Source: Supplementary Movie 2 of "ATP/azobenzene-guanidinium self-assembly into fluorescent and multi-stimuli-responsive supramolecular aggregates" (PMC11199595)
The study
The authors mix unmodified ATP with AzoDiGua, a water-soluble azobenzene carrying two guanidinium groups that binds nucleotides and can be switched between its trans and cis forms by UV and blue light. They study the micrometre-sized aggregates present in the mixture and test how light, metal ions and an enzyme act on them. There are no cells in the sample.

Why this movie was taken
It is part of the light tests. ATP (1 mM) and pure trans-AzoDiGua (1 mM) were mixed in 50 mM Tris HCl at room temperature (pH 7.4 in the paper's standard conditions) and left for 10 min. The sample, in a well of a 96-well plate, was then exposed on the microscope to UV (395/25 nm, 26 mW/cm2) and afterwards to blue light (480/30 nm, 40 mW/cm2). Single panel, transmission microscopy, no fluorescent marker; the authors detect aggregates as regions darker than the background. The printed clock runs from 0 to 211.5 s, about 0.5 s per frame, and a label is added to it during blue light. Scale bar 20 µm; its drawn length differs between the first and last frames.

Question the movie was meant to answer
Do UV and blue light change the number, size or shape of the aggregates, and if so how fast?

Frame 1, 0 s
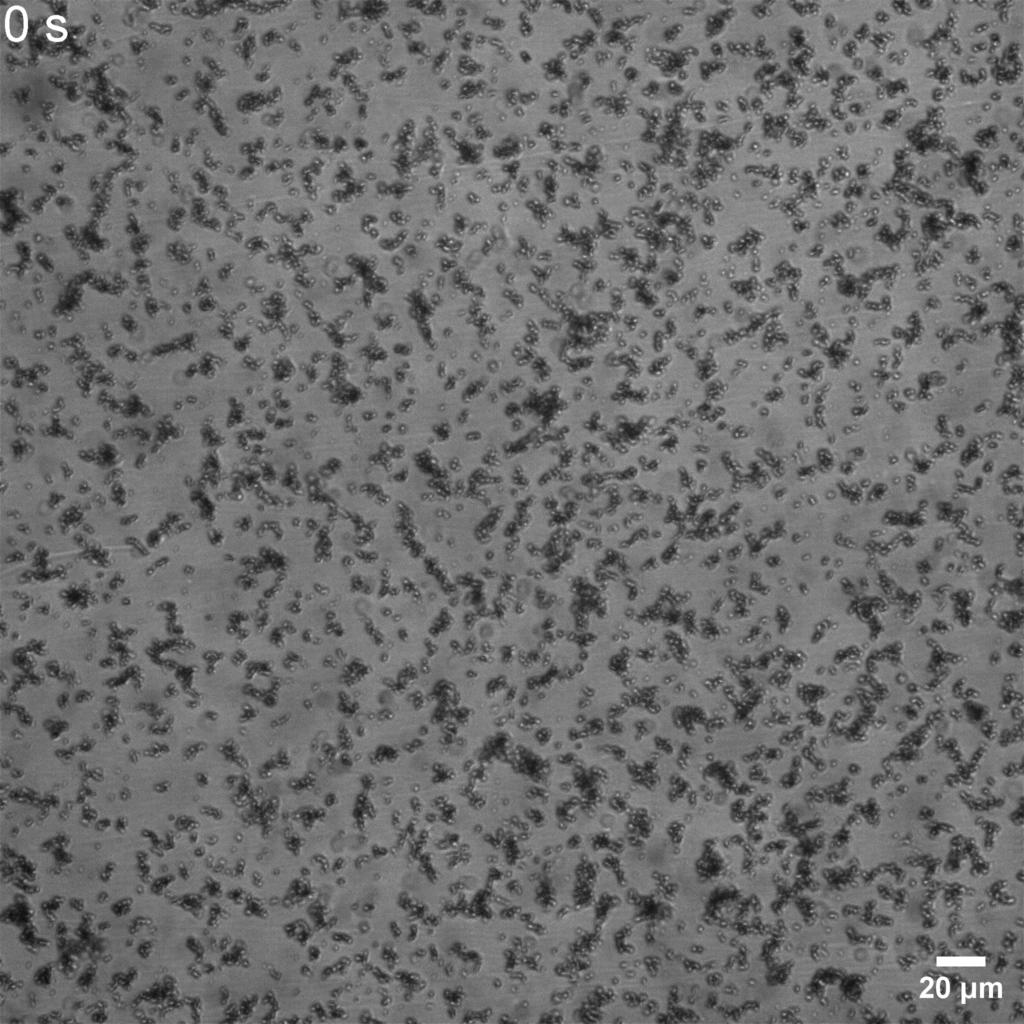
ATP and trans-AzoDiGua have already assembled into a dense population of micrometre-sized aggregates. At this pH, ATP's triphosphate carries close to four negative charges and each AzoDiGua two positive ones, so guanidinium-phosphate salt bridges probably hold the molecules together, helped by stacking of the flat trans-azobenzenes with each other and with adenine. Many weak contacts of this kind can gather small molecules into a concentrated phase without any polymer.

The units are small rounded or short rod-like bodies, roughly 3-5 µm by the printed bar (approximate, since the bar's length changes later). Some are single, but many adhere in chains and branched clusters of 10-20 µm or more. Their outlines stay distinct where they touch, so they have stuck without merging into larger drops. That suggests a solid, gel-like or very viscous material, though one frame cannot exclude slow coalescence. Most lie in one focal plane, probably settled on the well bottom; blurred ones lie above or below it.

The experiment asks whether the assembly depends on azobenzene shape. UV should bend AzoDiGua into the more polar cis form, which stacks poorly, and blue light should return much of it to trans. If trans stacking is essential, UV should dissolve the aggregates and blue light rebuild them.

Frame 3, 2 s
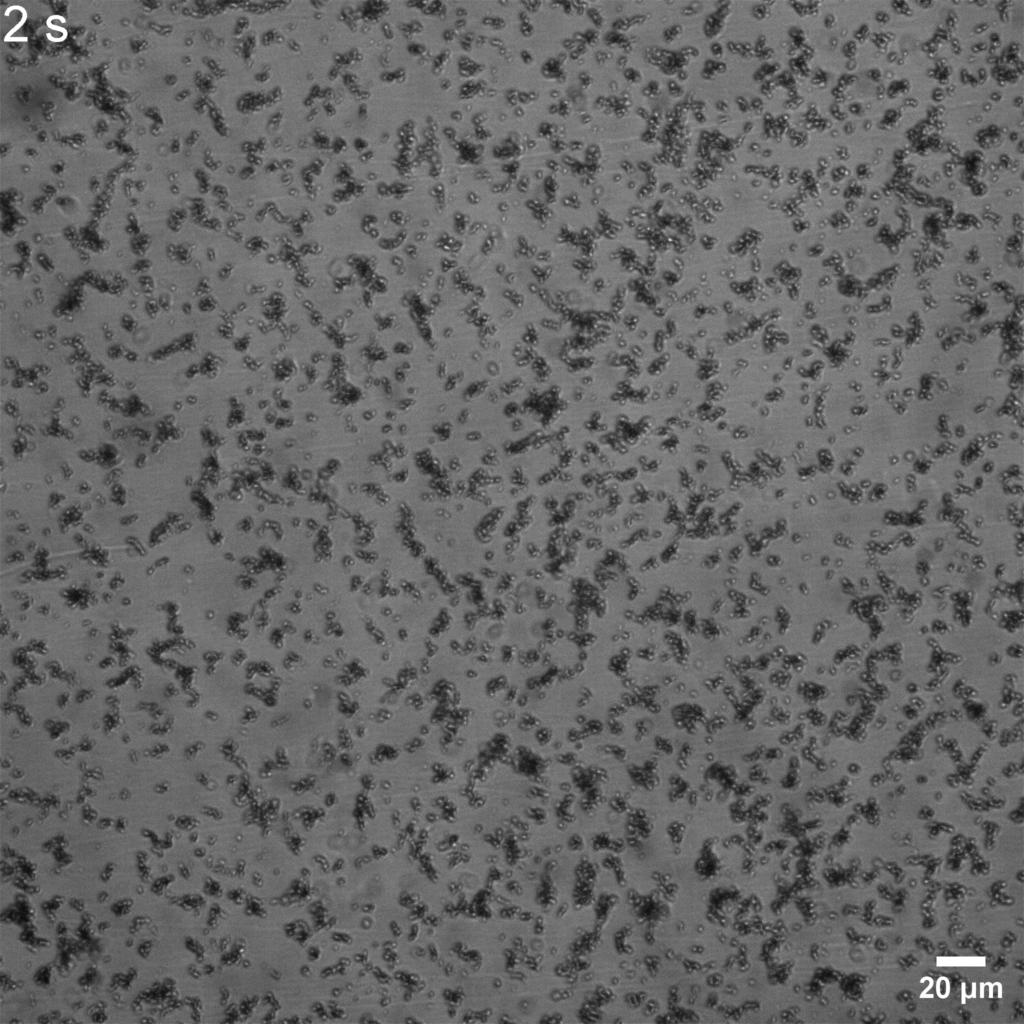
The ATP-AzoDiGua aggregates remain intact over these 2 s. The same chains and branched clusters keep their shapes and positions, with no clear loss, shrinkage or rounding of their small units. If UV is already on, which the frame does not say, either too little trans-AzoDiGua has switched to cis to destabilise the assembly, or dissolution lags behind switching. In other azobenzenes each isomerisation takes picoseconds, but converting a whole population depends on how many photons arrive, and a dense aggregate must then release its molecules.

The in-focus clusters barely jiggle, which fits bodies resting on, and probably sticking to, the well bottom. Some blurred aggregates outside that plane instead shift by several micrometres, more than diffusion alone should move large clusters, so a weak flow probably carries them. Touching units still show no fusion, but 2 s is too short to separate a solid from a very viscous liquid.

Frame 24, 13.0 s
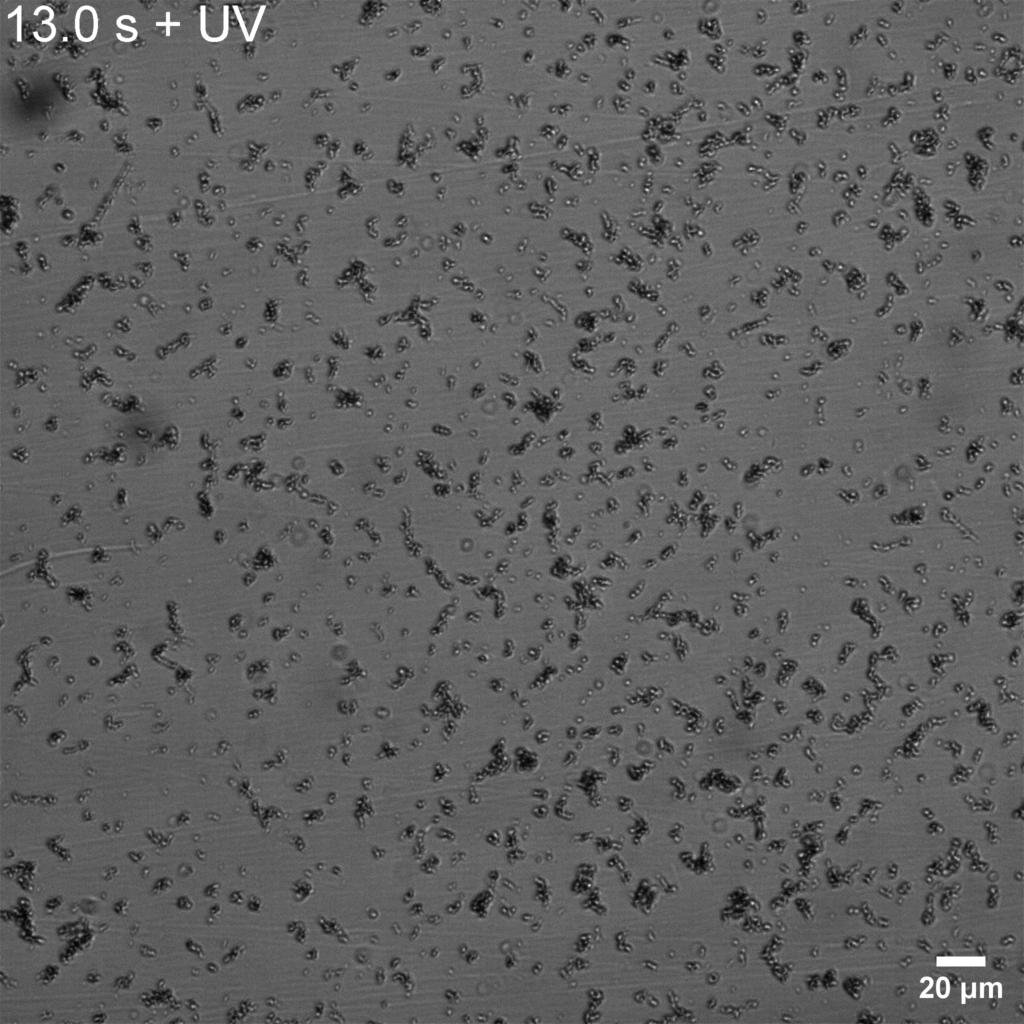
UV is now dissolving the ATP-AzoDiGua assembly. The label first reads UV at 3.0 s, so the stability I noted at 2 s was the pre-UV baseline rather than a lag. Over the following 10 s the aggregates decline steadily, and the area they darken falls by nearly 40%: many single bodies shrink to specks or disappear, and clusters thin and break into shorter pieces. The densest clusters persist in recognisable positions, which argues against flow having swept the material away. A slight focus shift may hide some aggregates but would not break up clusters that stay sharp.

UV is probably converting trans-AzoDiGua to bent cis, which weakens stacking, so molecules leave faster than they rejoin. Small units, with more surface per volume, would go first, while packed clusters shield their interiors. Gradual loss over seconds fits accumulating photoconversion plus release, though the frames cannot separate the two. Surviving units still look distinct and do not fuse, so the material erodes without visibly turning into coalescing droplets.

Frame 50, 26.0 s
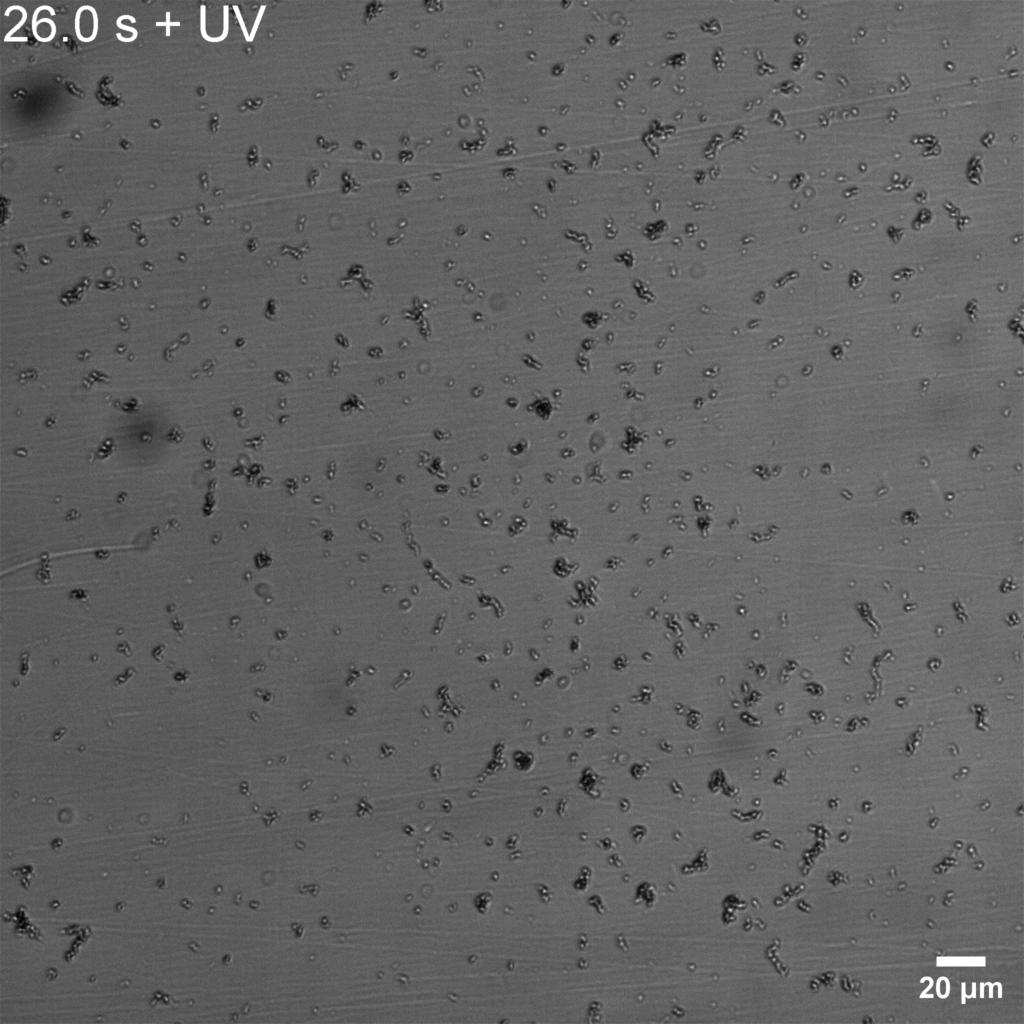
UV keeps dissolving the ATP-AzoDiGua aggregates, and the loss is progressive rather than a sudden collapse. A little over half the material present at 13 s is gone by 26 s. Branched clusters lose arms and outer units where they sit, and long curved chains thin along their whole length; one near the lower right keeps its curve but loses its bulky end and side branch. The densest clusters shrink to compact cores.

As cis-AzoDiGua accumulates, the remaining trans probably falls below the concentration needed to sustain the dense phase, so molecules keep leaving exposed surfaces and the thin contacts between units. Many isolated specks also survive, which qualifies my size argument: some are probably remnants of larger clusters, so small size now does not mean small size at the start.

Some cores look rounder, which could mean erosion or slight softening, but I see no clear fusion or growth. The continuing decline suggests that photoconversion, molecular release, or both are still under way.

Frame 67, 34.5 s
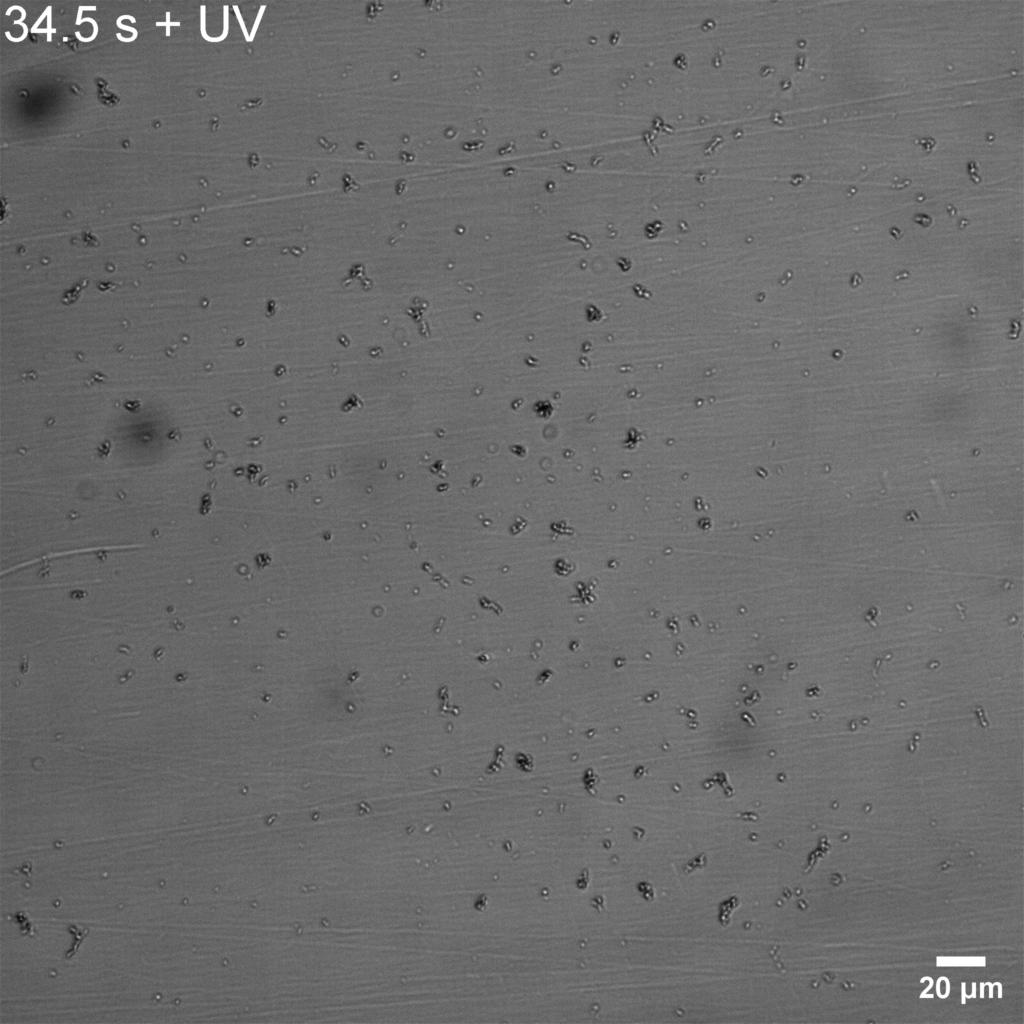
UV continues to dissolve the ATP-AzoDiGua assembly at a fairly steady pace, with roughly half of the remaining aggregate material lost in 8.5 s. Many single units fade out where they lie, while larger clusters shed outer units and narrow. A winding chain thins along its length and breaks into faint remnants, as expected if molecules escape all along its exposed surface. Marks on the well bottom stay sharp, so defocus does not explain the loss.

Several surviving clusters keep their branched outlines as their units shrink, and none visibly fuse. This weakens the softening I considered at 26 s and favours erosion of a solid or very viscous material, probably as cis-AzoDiGua accumulates and molecules leave without rejoining. Compact clusters still last longest, fitting their larger starting mass and shielded interiors.

A few broad blurs barely change while the aggregates vanish, so they are probably dust or optical marks rather than the out-of-plane aggregates I assumed.

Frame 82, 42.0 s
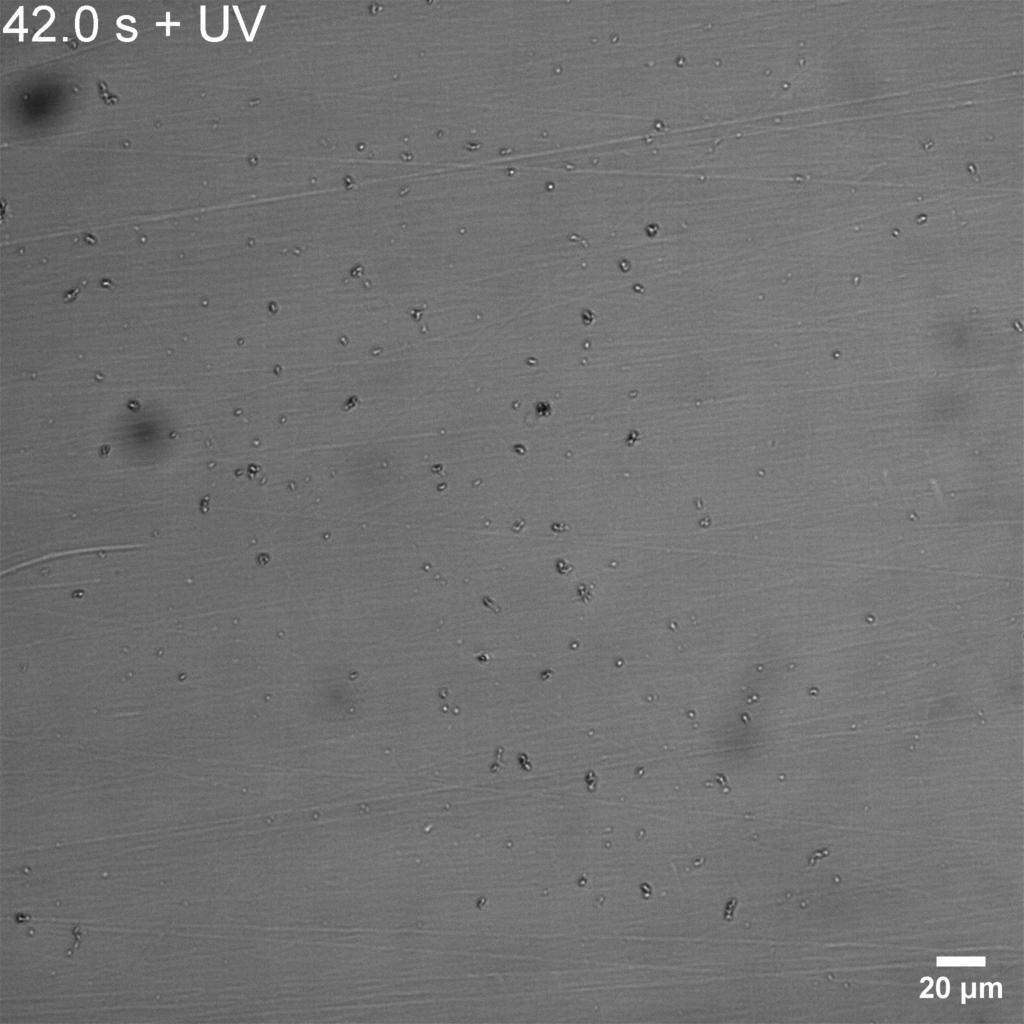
UV has now brought the ATP-AzoDiGua assembly close to full dissolution, with well over half of the material left at 34.5 s lost in another 7.5 s. Most isolated units fade out where they lie, and many clusters are reduced to one to three units. In one small cluster, the joints disappear before the units do, leaving separate specks in their original places. The units therefore neither pull together nor drift apart, which fits erosion of a solid or very viscous material, with each piece probably stuck to the well bottom.

The loss shows no sign of levelling off, so any cis-rich steady state under UV probably holds too little trans-AzoDiGua to sustain the dense phase. Shrinking bodies also expose more surface per volume, which may speed their final disappearance. One compact cluster near the centre remains conspicuous; the frames cannot tell whether it is simply thicker or contains something less light-sensitive.

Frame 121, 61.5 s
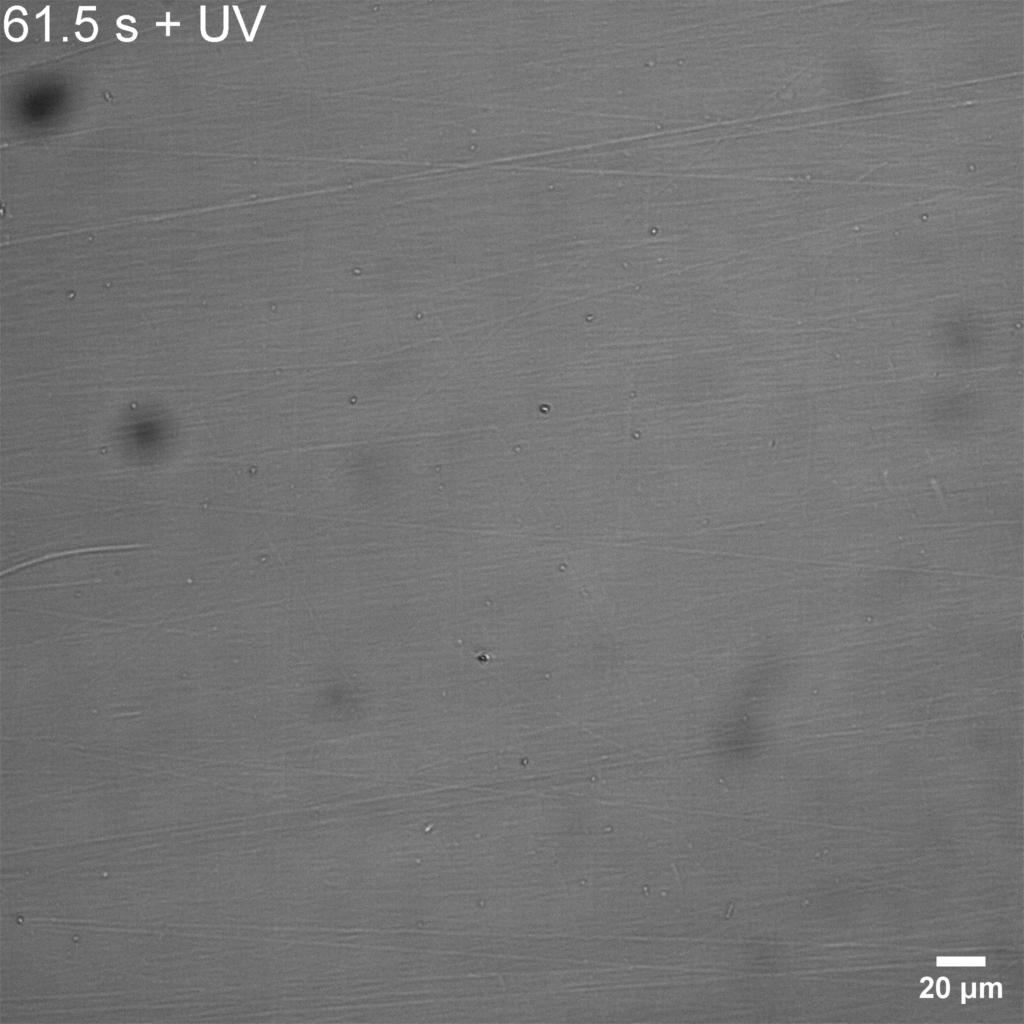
UV has now dissolved almost all of the visible ATP-AzoDiGua assembly, about 58 s after the lamp came on. Most of the remaining material goes by about 52-55 s. After that only faint specks are left, and they change slowly, partly because so little remains to lose. ATP and mostly cis-AzoDiGua have presumably returned to solution, where this contrast cannot show them.

The conspicuous compact cluster near the centre also shrinks, ending as one small rounded body. This suggests that it was simply thicker, not light-resistant. Other clusters fade in place to single specks, and none merge, so erosion continues to the end.

The faint specks at former cluster sites could be last trans-rich cores still dissolving, or a residue stuck to the well bottom. One sharp dark particle below the centre hardly changes while its neighbours vanish, so it is probably debris, as the unchanging broad blurs probably are.

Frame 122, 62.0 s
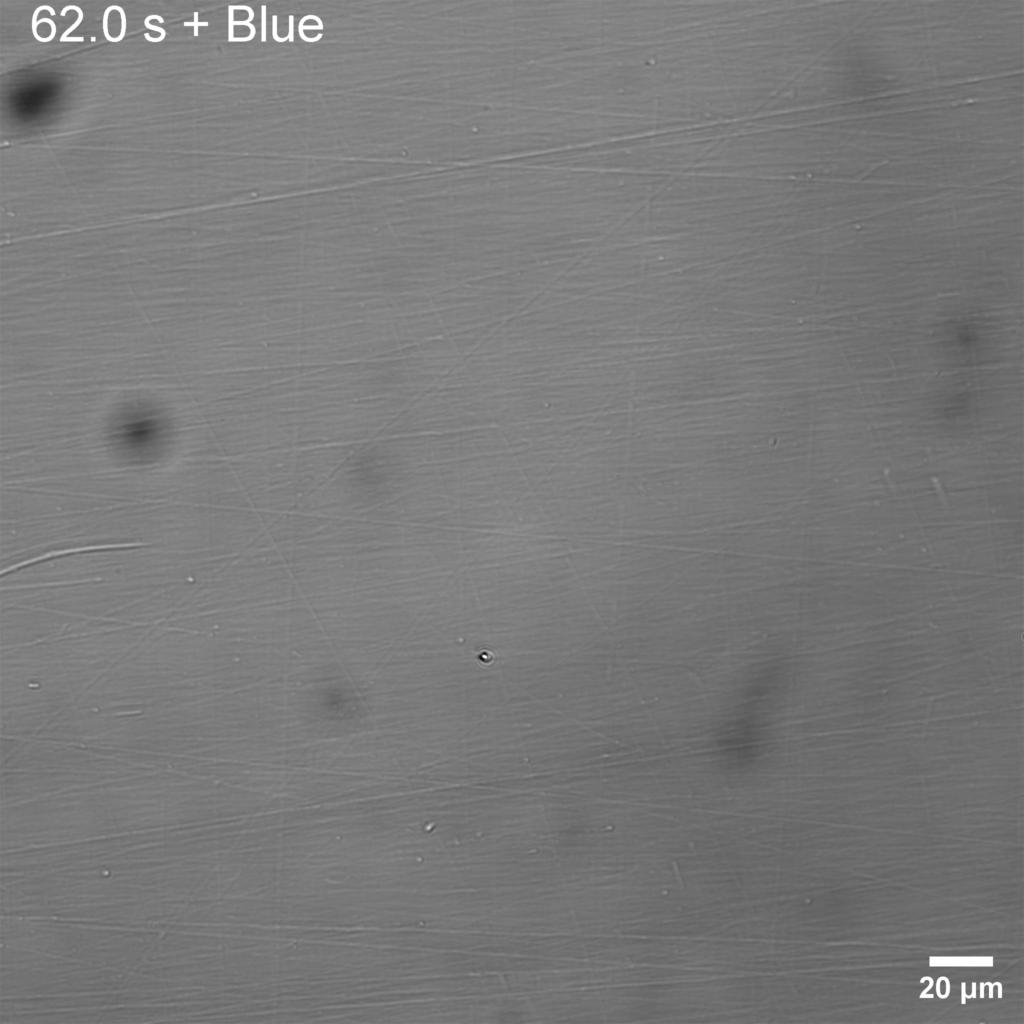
The UV-dissolved ATP-AzoDiGua mixture now comes under blue light, and no new aggregates can be made out yet. Most of the remaining faint specks, including the small rounded remnant of the central cluster, disappear between these two frames. The earlier erosion was far too slow to do this in 0.5 s, and blue light should favour trans-AzoDiGua and reassembly. More probably the recording was interrupted and dissolution finished unseen, so the clock here may not be continuous; the field also jumps by about half a micrometre and the image grain changes, as after a restart.

The same scratches on the well bottom stay fairly sharp, so this is the same field, although a slight focus change could hide the faintest specks. Their loss favours last dissolving cores over a stuck residue, while the persistent sharp particle below the centre still looks like debris. The right half is already dimmer than the left, which could be the lamp or the first scattering from material forming out of focus.

The scale bar lengthens by about 30% without any change in magnification, so my earlier sizes are uncertain by about that much. Blue light should now begin returning cis to trans, but rebuilding also needs molecules to nucleate and grow.

